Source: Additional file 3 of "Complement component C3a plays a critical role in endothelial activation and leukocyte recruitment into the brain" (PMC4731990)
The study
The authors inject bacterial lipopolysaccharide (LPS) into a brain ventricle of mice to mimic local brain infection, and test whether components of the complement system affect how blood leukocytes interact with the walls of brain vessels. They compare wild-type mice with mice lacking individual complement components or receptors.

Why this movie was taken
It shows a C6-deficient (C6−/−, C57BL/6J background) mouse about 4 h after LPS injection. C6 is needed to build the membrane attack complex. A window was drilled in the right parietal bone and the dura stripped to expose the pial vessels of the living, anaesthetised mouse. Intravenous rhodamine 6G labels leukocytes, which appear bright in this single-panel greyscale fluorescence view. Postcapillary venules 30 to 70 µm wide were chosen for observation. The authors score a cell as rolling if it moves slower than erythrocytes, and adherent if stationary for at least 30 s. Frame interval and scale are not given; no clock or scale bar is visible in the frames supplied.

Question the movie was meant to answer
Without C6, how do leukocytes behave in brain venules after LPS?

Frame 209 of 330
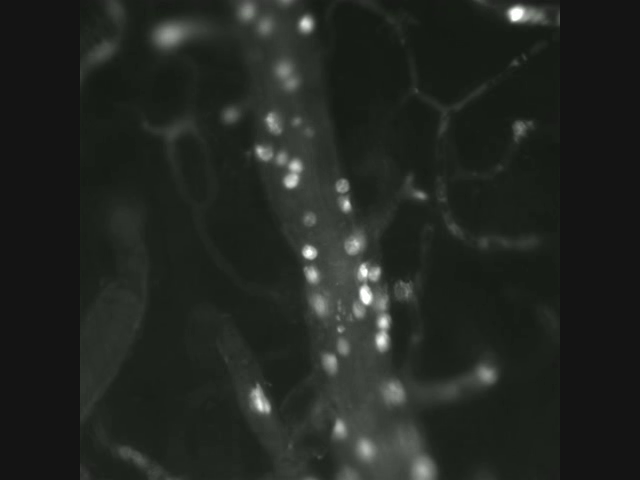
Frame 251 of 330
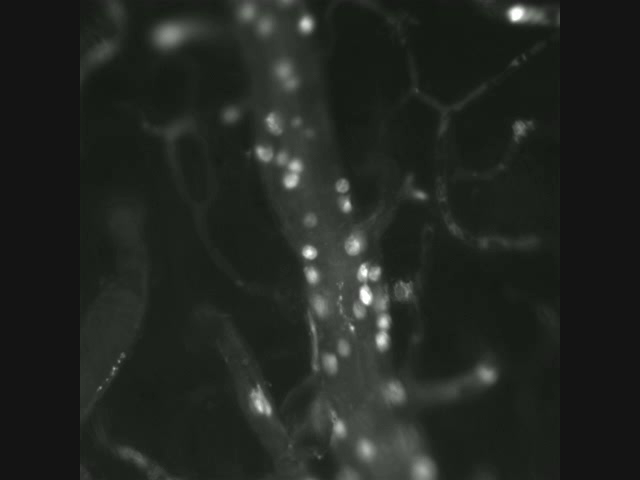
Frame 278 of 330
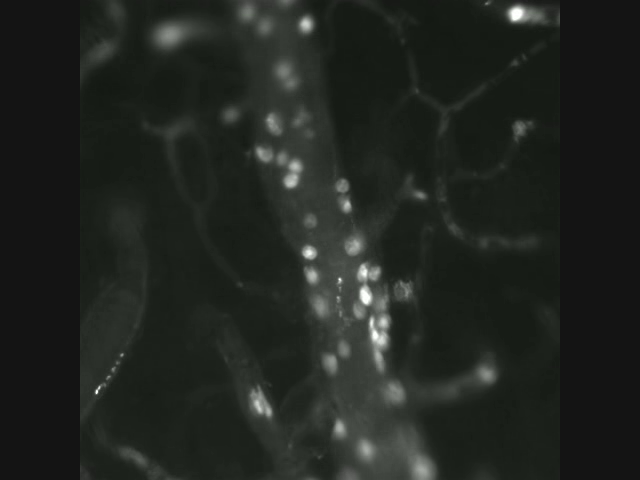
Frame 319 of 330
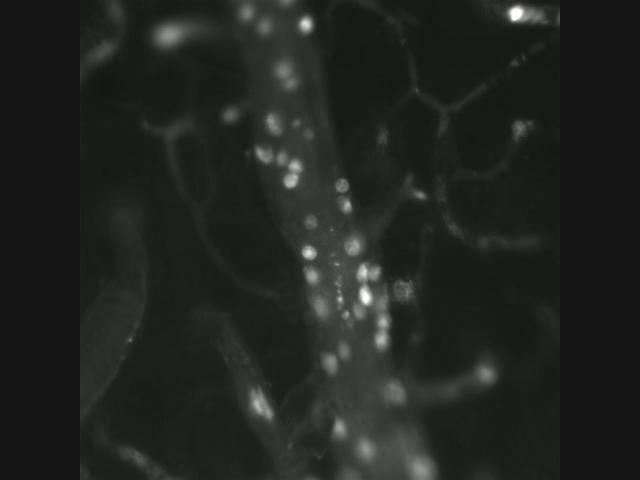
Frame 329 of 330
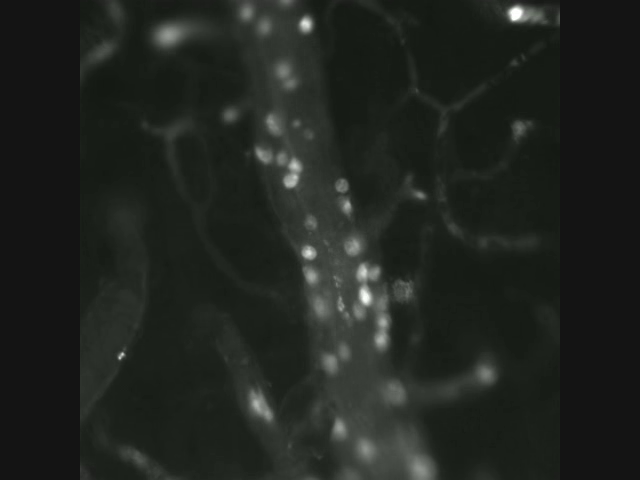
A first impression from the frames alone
A bead row forms, largely vanishes and is followed by new capture on a leukocyte-poor vessel. Frames: beads line this vessel's edge by 244-251, persist to about 291, are mostly gone by 300, and a compact bright body sits there at 329. The vessel looks broad and smooth and holds no clear arrested leukocytes, so it may be an arteriole, although vessel type is not shown. Inference: particle capture here does not need adherent leukocytes, and abrupt loss of most beads suggests a shared tether. Row and chain both become prominent late, so a field-wide trigger such as dye illumination or LPS-driven endothelial secretion is possible.

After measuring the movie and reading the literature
Bead strings form and break in brain vessels
In one mouse lacking complement C6, a row of platelet-sized bright beads built up on a brain vessel wall away from any stuck white cell, crept slightly and then vanished in one image step; what the beads are and what held them was not tested.

What cannot be tested comes first: no platelet, VWF or DNA label, no light-dose series, no saline movie, no clock, and one movie per genotype. Cause and identity are therefore inference.

The row itself is real. On the edge of the dim left vessel nothing is seen until frame 234; a streak appears at 238, a tailed body at 241, and 5-8 beads stand in single file in every distinct image from 244 to 291. Beads are 3-4 px, leukocytes 10-15 px, which suits platelets. Between 291 and 294, one image step, the row is lost; a few spots linger to about 301 and a compact body arrives at 321. Local drift is at most 0.2 px, while matched beads creep 1-2.5 px. One gap shortens as two lengthen, so a simply stretching strand is not demonstrated.

Does it repeat? Three rows occur in 2 of 3 movies: two in C6-/- and one in C3-/-. Abrupt loss is seen in 1 of 3. Distance from arrested leukocytes holds for 1 of 3: the side row is about 146 px from the nearest detected one, the C3-/- row about 25 px, and the main chain sits among them. So the reader's claim that capture does not need adherent leukocytes rests on one event, and upstream leukocytes outside the field cannot be excluded.

The shared-tether idea is plausible, but a flow burst clearing separate platelets fits equally well. Light is plausible because dye signal falls 14-17% in all movies and new beads accumulate in two of them, yet WT fades the same with little gain and no row found (0.8 to 3.0 beads against 0 to 13.3 in C6-/-). WT crowding limits that comparison. A field-wide trigger is weakened because the main chain starts about a hundred frames before the side row. Vessel type remains undecided and a companion capillary remains possible.

The paper counts only leukocyte rolling and adhesion; the text passages and Figs 2, 4, 5 and 6 report no beads. Photochemical platelet dots on mouse cerebral arterioles and break-up of venular thrombi are published, as are endothelial VWF strings. My reading is an unreported example of a known kind, probably platelets on the wall. Labelled platelets and VWF at low and high light would decide it.

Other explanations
(a) Small capillary or marginal channel at the vessel edge, 0.25. For: beads follow a faint line that sometimes brightens along its length. Against: line is only 2-4 grey levels above lumen and follows the wall contour; the C3-/- row lies inside the venule outline, which does not settle the side row. (b) Leukocyte tether, sling or fragments, 0.15. For: a tailed bright body at 241 precedes the row. Against: signal then rises about fourfold, so material is added, and no cell body remains. (c) Separately held platelets cleared by a burst of flow, no shared strand, 0.35: fits loss and the uneven gaps as well as a tether does; flow could not be measured. (d) Neutrophil extracellular trap with particles, 0.05; no DNA label. (e) Image artefact, below 0.03. (f) Arteriole or venule: cannot tell; transverse banding in temporal variance hints at muscle, but the C3-/- venule is striped too.

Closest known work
Nearest: PMC4561902 (opened by passages): mouse cerebral arterioles; labelled platelets appear as bright dots on the wall after photochemical injury; in venules, after ADP stops, thrombi break up and are carried away. Differs: deliberate injury, no local LPS, no ordered row in passages read. PMC9910005 (opened by passages): light/dye (FITC-dextran) platelet aggregation in cerebral arterioles and venules; occlusive endpoint. PMC3612042 (opened by passages): endothelial VWF strings start platelet adhesion and bind C3 and C5 in culture; no brain vessel or deficient animal in passages read. PMC6053440 (opened by passages): cells on VWF strings, mainly culture. PMC4928115 (not opened): neutrophil tethers and slings. Left as new: unlabelled-identity bead rows in LPS-treated brain vessels in one C6-/- and one C3-/- movie.

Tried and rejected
First bead counter was contaminated by leukocyte texture; repeated with leukocytes masked, it found the known rows in C6-/- and C3-/- but none in WT (17% of field masked, so a row there among leukocytes could be missed). C3-/- row region also gave brief signals at frames 51-81 and 171, unverified and perhaps passing cells. C3-/- branch signal fluctuates strongly and is not a steady rise. Field-wide simultaneous onset rejected. My earlier claim of repeated late rows in leukocyte-poor vessels is narrowed: the C3-/- row has a leukocyte about 25 px away. Flow direction and anchored end not established: leftover spots lie at one end at 294-298, one lies back along the row at 298-301.

